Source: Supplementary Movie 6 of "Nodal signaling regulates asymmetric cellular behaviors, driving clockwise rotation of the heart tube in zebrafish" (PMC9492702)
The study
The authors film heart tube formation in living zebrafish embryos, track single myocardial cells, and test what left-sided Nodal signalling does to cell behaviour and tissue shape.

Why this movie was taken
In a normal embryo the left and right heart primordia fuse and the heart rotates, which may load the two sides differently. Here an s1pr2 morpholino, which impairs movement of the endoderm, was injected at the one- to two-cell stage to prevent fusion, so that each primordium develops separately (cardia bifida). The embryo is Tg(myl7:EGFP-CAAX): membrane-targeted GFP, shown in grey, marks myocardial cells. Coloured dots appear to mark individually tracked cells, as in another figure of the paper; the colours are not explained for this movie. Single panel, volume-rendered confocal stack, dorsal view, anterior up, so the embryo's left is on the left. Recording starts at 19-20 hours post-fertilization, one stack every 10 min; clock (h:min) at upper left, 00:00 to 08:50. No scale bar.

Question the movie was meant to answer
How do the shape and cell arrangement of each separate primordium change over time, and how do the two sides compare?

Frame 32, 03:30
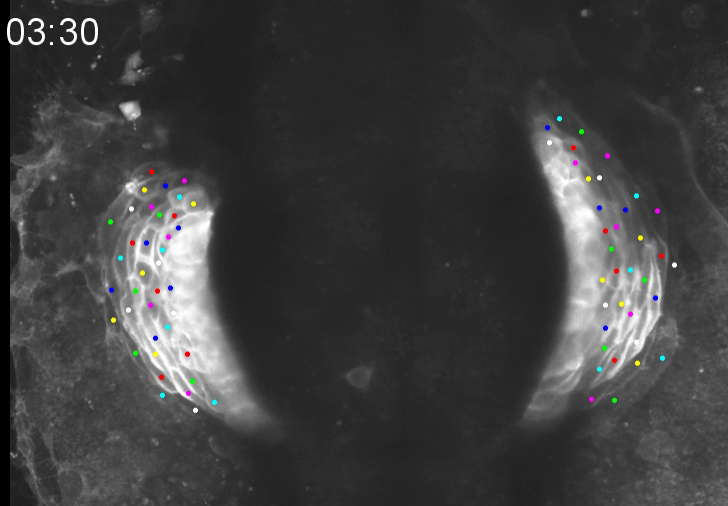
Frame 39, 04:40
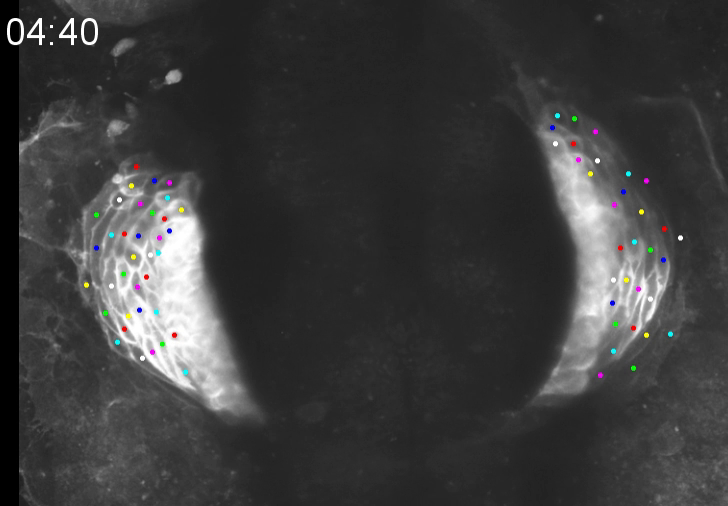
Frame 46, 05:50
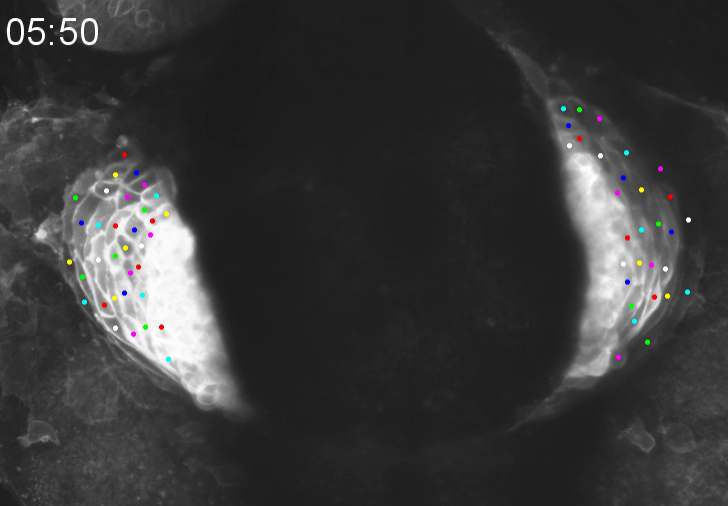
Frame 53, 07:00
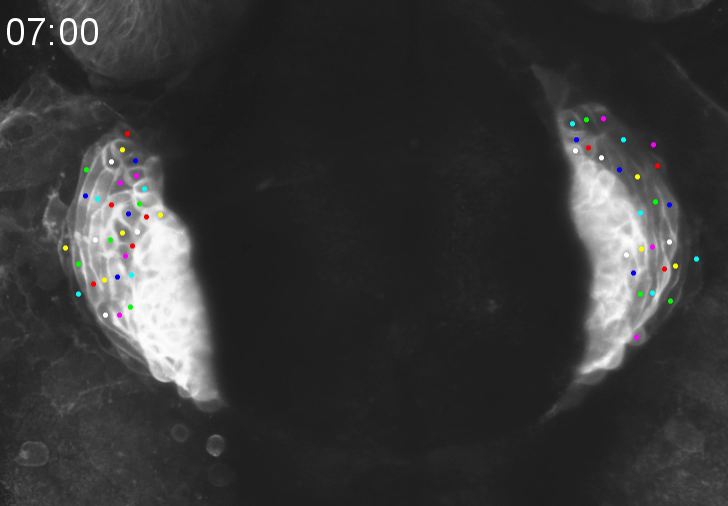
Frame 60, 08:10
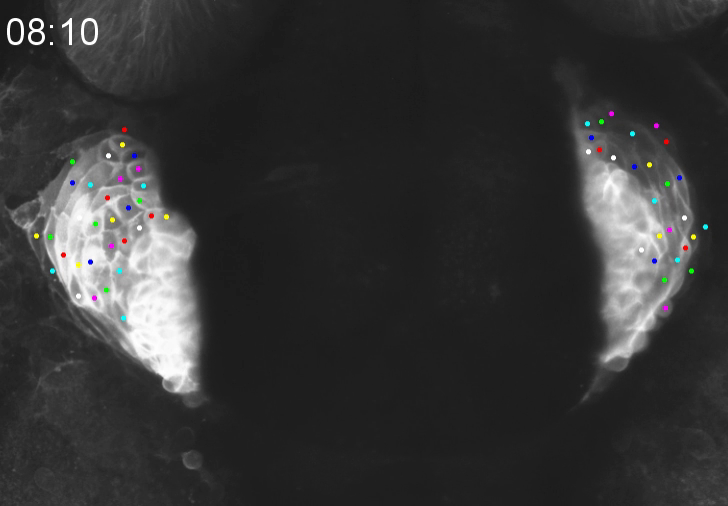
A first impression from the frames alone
A lengthwise file of left flank cells pivots into a crosswise row with its order kept. Seen: at 03:40 four neighbouring tracked cells lie almost in line along the sheet. By 07:00 the same four lie nearly side by side across it, in the same order, and they stay so at 08:10. The line turns by roughly 70 degrees, clockwise in dorsal view, and the first part coincides with the abrupt step near 04:00. Inference: part of the shortening and widening may be solid-like rotation of small cell groups, not only neighbour exchange or cell flattening. The notes describe gradual shear but not a local pivot. Sheet curvature could exaggerate the turn.

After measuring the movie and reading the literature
Four heart cells turn mainly by sliding
In one zebrafish embryo whose two heart halves stayed apart, four neighbouring cells in the left half go from a slanted line to a side-by-side row, but the cells' own direction turns much less than the line does, so they mainly slide past one another, as in the cell rearrangement the paper already describes.

When the separate left heart primordium of this s1pr2 morphant shortens, four neighbouring flank cells change from a slanted line to a side-by-side row. Do they pivot as a solid? The decisive test, 3D tracks with cell outlines, could not be run, so what follows is 2D.

The change is real in this one file. The line falls from 74 degrees at 03:40 to 32 at 04:10 and 13 at 07:00, with order kept and 3 of 3 pairs still neighbours. It does not then hold still: it reaches -16 by 08:10.

The cells' direction lags behind. Local membranes ran at 122 degrees at 03:40, already 48 degrees from the supposed lengthwise file. They moved about 4 degrees while the line turned 42, and about 19 by 07:00. The red cell moved 29 pixels along the cells relative to the cyan cell and 5 across during the main step. The same lag appears in 9 of 9 large-turn files of this movie: axis 18-29 degrees, file 56-89. These files overlap, and three of the four in this window on the left share these cells.

Rotation is not absent. Neighbours give about 25-28 degrees of the 61, up to 35 in the poorest fit, with the opposite turn on the right. It belongs to the flank rather than to a separate small group. The local map leaves 10-20 degrees unexplained, so sliding is concentrated here or projection adds to it. After 07:00 widening also contributes.

The result does not extend to all hearts. In the normal embryo, local rotation supplies most of large left turns (47 of 68 degrees early). Late in that movie the cell axis turned with the file in 8 of 9 readable left files, although it lagged in 7 of 7 readable early left files. Whole-heart rotation is a likely reason, but that is inference. No Nodal claim is made.

The source paper covers the process. Fig. 3 shows row cells piling into several rows. Fig. 6 and Supplementary Fig. 5, which include this embryo, plot overlap and stronger left peripheral convergence. Fig. 6b places the blue and cyan cells in different arrays from the start, so this was never one circumferential file. Only sliding between rows is not plotted. I judge this a further example of the paper's rearrangement, of low interest, and the solid-pivot reading as unsupported.

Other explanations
1. Solid-like pivot of the small group alone: about 5%. Against: axis lag in 9 of 9 files in this movie and displacement along the cells. For: 25-35 deg of local rotation exists, but it is shared by the flank and mirrored on the right (median neighbour-pair turn -19 deg left, +28 right). Rotating with the tissue is the better reading for late Movie 1 (8 of 9).
2. Projection of a curving sheet: about 15% as the main cause, probably a contributor. For: 2D tracks on volume renderings; the authors warn that obliquity affects 2D lengths. Against: no matching jump on the right at frames 33-36 and a nearly steady membrane axis. Not excluded without 3D.
3. Identity swap of hand-placed tracks near 04:00: under 5%. Colours continue and crops look continuous; the manual clicks cannot be rechecked.
4. Selection: partly true. It is one of only 2 places with large left turns in this window.

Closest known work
Nearest, opened: PMC9492702 (source), same embryo and process: oriented rearrangement, overlap, circumferential cell axis, stronger left peripheral convergence. Left as new: only the shear between rows for this one file.
PMC11486408 (opened, passages): cell sliding drives left-right rotation of the Drosophila hindgut, separately from convergent extension. Different organ and mechanism.
PMC8354640 (opened, passages): zebrafish chamber cardiomyocytes rearrange and chambers twist during looping. Later stage, whole chambers.
PMC12539208 (opened, passages): Nodal and FGF in cardiac progenitor migration. Speed and F-actin; no file turning in the passages found.
Abstract only: PMC8481280 (strain maps in zebrafish gastrulation), PMC5986786 (neighbour exchange in chamber remodelling).

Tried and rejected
First linking gates lost two dots at frame 34 and one run returned nothing; wider gates plus stitching fixed it. One script crashed and was redone.
My earlier wording that large turns in normal embryos follow from convergent extension was too wide and is dropped. In Movie 1 local rotation supplied 47 of 68 deg (early left) and 49 of 74 (late left) in large turners.
Axis-lag test in Movie 1: axis turn under half the file turn in 7 of 7 readable early left, 7 of 7 early right, 5 of 5 late right, but 1 of 9 late left files; most left files were unreadable (76 of 83 early, 42 of 51 late).
The neighbour map predicts file turns variably: correlation 0.53-0.78 in Movie 6, 0.87-0.97 in Movie 1, 0.49-0.86 in Movie 7, 0.30 and -0.05 in Movie 8.
Nodal dependence is not claimed: large turns early were 83 of 454 left and 19 of 66 right (Movie 1), 4 of 143 and 6 of 197 (Movie 7), 0 of 59 and 0 of 18 (Movie 8), but files overlap, there is one embryo each, and tracks there were not checked by eye.

